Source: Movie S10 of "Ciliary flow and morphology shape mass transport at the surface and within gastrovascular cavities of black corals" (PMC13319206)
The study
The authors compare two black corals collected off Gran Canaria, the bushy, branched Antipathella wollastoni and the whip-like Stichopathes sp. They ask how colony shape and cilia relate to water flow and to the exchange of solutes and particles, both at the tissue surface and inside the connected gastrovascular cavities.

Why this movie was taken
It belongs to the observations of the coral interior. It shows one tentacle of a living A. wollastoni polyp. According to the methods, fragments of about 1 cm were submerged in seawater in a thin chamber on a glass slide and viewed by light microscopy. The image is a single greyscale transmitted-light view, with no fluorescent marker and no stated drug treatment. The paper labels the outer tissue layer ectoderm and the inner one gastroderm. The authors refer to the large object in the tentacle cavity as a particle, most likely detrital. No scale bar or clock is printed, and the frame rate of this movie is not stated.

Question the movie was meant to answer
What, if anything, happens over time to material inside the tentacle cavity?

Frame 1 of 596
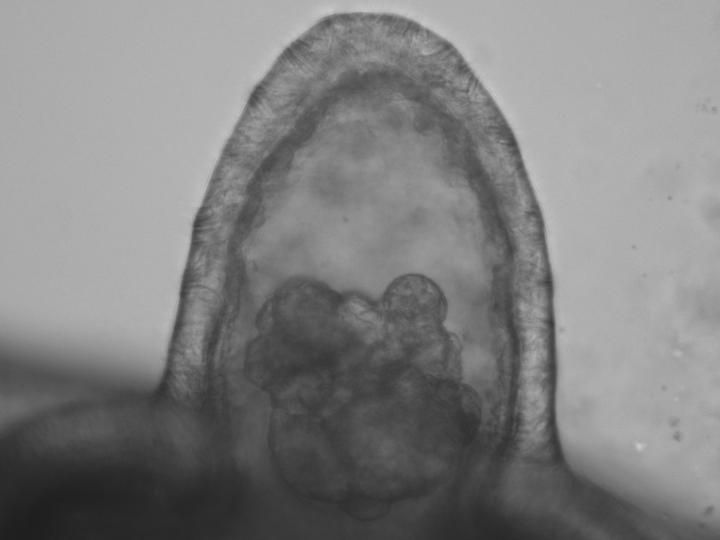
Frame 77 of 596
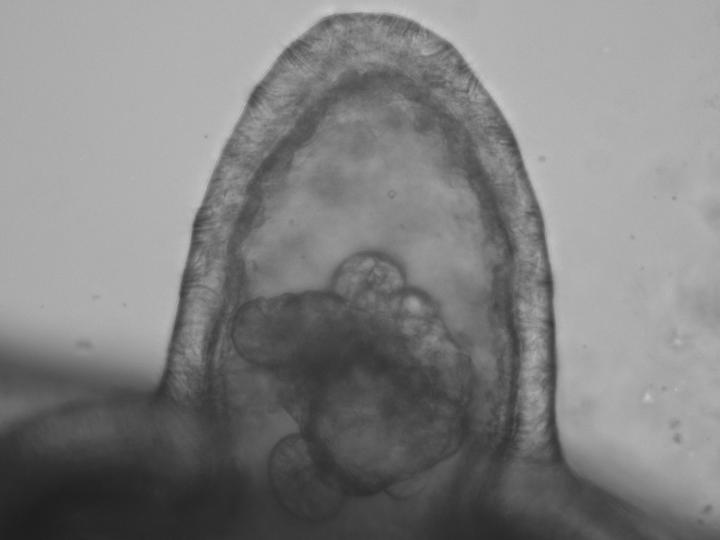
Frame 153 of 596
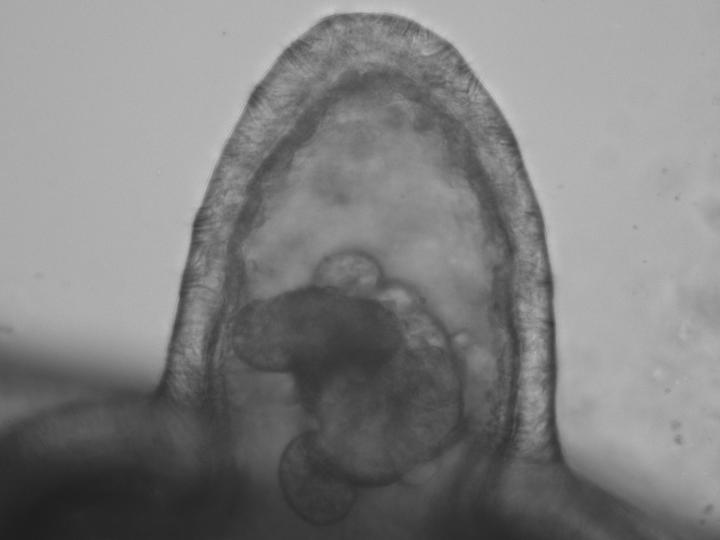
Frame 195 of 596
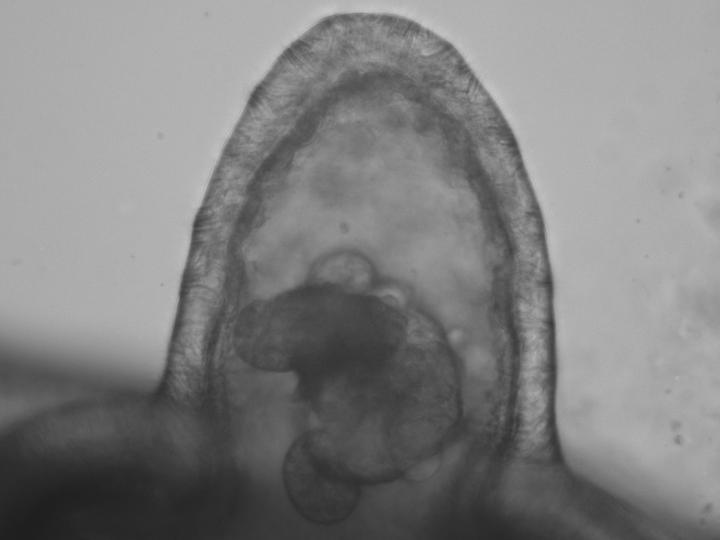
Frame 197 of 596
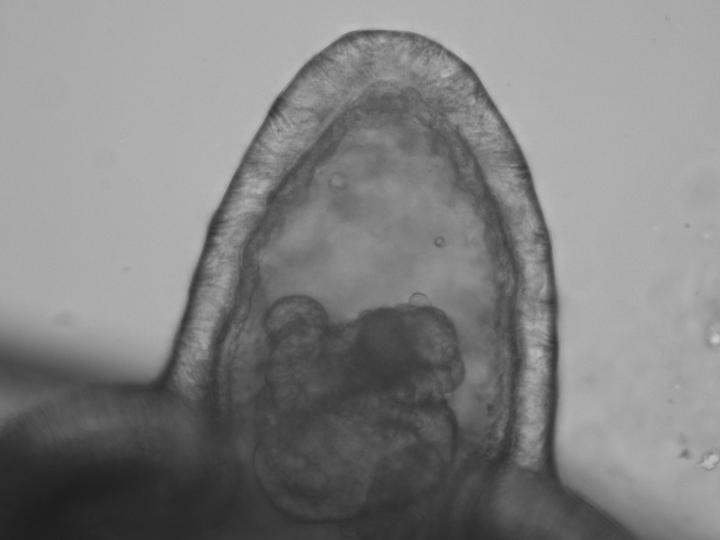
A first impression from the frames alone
The mass spins in place about the tentacle's long axis and returns to an earlier face, with no net travel. Seen: lobes cross in opposite directions at different depths, and the face at about 476-501 closely matches frame 1, while the mass stays at the same level and the wall is still within each clip. Inference: if the clips are in order, about one turn is completed under a lasting torque around the circumference of the lumen. A blind tube with purely axial flow would be expected to shuttle or expel a body rather than spin it, so the lining's drive may have a chiral or circumferential component. Established: gastrodermal cilia stir the cavity in other cnidarians. Cilia are not resolved here.

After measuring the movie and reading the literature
Lobed mass slowly turns inside a coral tentacle
In one tentacle of one black coral, a lobed lump turns in place by more than half a turn, slowing almost to a stop at times, but the movie does not show what turns it.

What could not be tested comes first. There is one mass in one tentacle, no clock, no drug and no ciliary map, so the cause of the motion is open. The one available check for a swirl, opposite streams at different depths in Movie S8, found none.

Inside a tentacle of Antipathella wollastoni lies a lobed mass filling most of the cavity's width. It turns. The file is two recordings joined at frames 196/197. Within each, the wall moves less than a pixel while the mass changes face. Early faces of the first recording reappear in the second in order, frame 1 matching 491 and frame 31 matching 527, above a mirrored control; from about frame 50 the numbers no longer beat that control, though the pictures agree. A stricter sign is that a body turned halfway shows its mirror outline: frames 323-341 match the mirror of 539-575, in order. Some other mirror resemblances are not explained by one simple turn. A knob followed across the mass implies roughly 225 degrees in the second recording, partly by eye. The mass centre stays within about 15 pixels.

The claim needs narrowing. Neither recording holds an unbroken full turn. The knob rises about 20 pixels in each recording, so the axis tilts. The turning is not steady: image motion falls about tenfold and nearly stops by frame 186. It slows at a similar face in both recordings, with a long lobe near the left wall, which suggests contact drag (inference).

The still tentacle wall argues against local contraction. The source paper infers ciliary flow in these tentacles. In one S8 tentacle, 124 of 127 tracks near the base cross in one direction, while only 8 of 60 nearer the tip run mainly across. So flow at that base is not purely axial. But the direction did not reverse as focus changed, and the return flow was missed at all sampled depths, so an eddy in the image plane fits as well as a swirl. Uneven ciliary flow around an off-centre lump is the likeliest cause; chirality is not supported. The lump might also be living and self-turning; its edges flickered no more than the lumen, a weak negative.

The nearest opened work is the source paper, which shows the mass in Movie S10 and Fig. S6 as a detrital particle or colloid without describing a turn, and a survey of cnidarian ciliary currents. What is left as new is a small one: this one mass turns in place, irregularly.

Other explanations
1. The mass is living and turns itself (ciliated tissue clump, larva or embryo, parasite), ~20%. For: smooth, bounded, rounded lobes. Against: flicker at lobe edges (0.078-0.079) is no higher than in the lumen (0.077), whereas ectoderm is 0.105 and gastroderm 0.087-0.089. Weak test: the frame rate is unknown and sensor noise was not modelled.
2. Circumferential (chiral) ciliary drive of the lining, ~10%. For: S8 transverse stream; the mass shows one sense. Against: no opposite stream at another depth, n=1, near-arrest.
3. Exchange flow or pumping from the polyp cavity, ~8%. Against: tentacle wall still. Not excluded: the base is opaque.
4. Tether twisting in the dark base, or editing artefact, ~2%. The cut cannot make within-clip turning; a hidden tether is not excluded.

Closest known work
Nearest opened: PMC13319206 (source): same movie, same mass, internal ciliary flow in black coral tentacles. Left as new: only the description that this one mass turns in place at a variable rate.
PMC13111671 (opened, passages): surface ciliary currents across cnidarians including Stichopathes; states that octocoral gastrovascular cilia drive internal flow, citing Harmata et al. 2013 (not read). No rotating body in a tentacle in the passages returned.
PMC4659590 (search opening only): hydroid gastrovascular flow abolished by a myosin inhibitor; different drive.
PMC11658467 (search opening only): gut flow by contractions in flatworms; different.
Searches on swirling flow in ciliated tubes, rotating tissue balls and embryos in tentacles found no matching case; the search covers titles and abstracts only.

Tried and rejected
Correction: the earlier version gave 121 of 127 S8 basal tracks; summing the windows of a check gives 124 one way, 1 the other, 2 neither. It also called the mass two thirds of the cavity width; in the crops it is nearer four fifths.
First matching run returned nothing, repeated as a check. First S8 script ran out of memory. Ensemble PIV on S8 gave near-zero vectors although streaks were visible; that null is not used. Particle linking replaced it. S9 drifts, and its streaks were not quantified. S7 was viewed only as stills. The top-edge detector in a check saturates and is not used. Handedness cannot be assigned, because which defocus faces the viewer is unknown. No speed in real units: no clock.

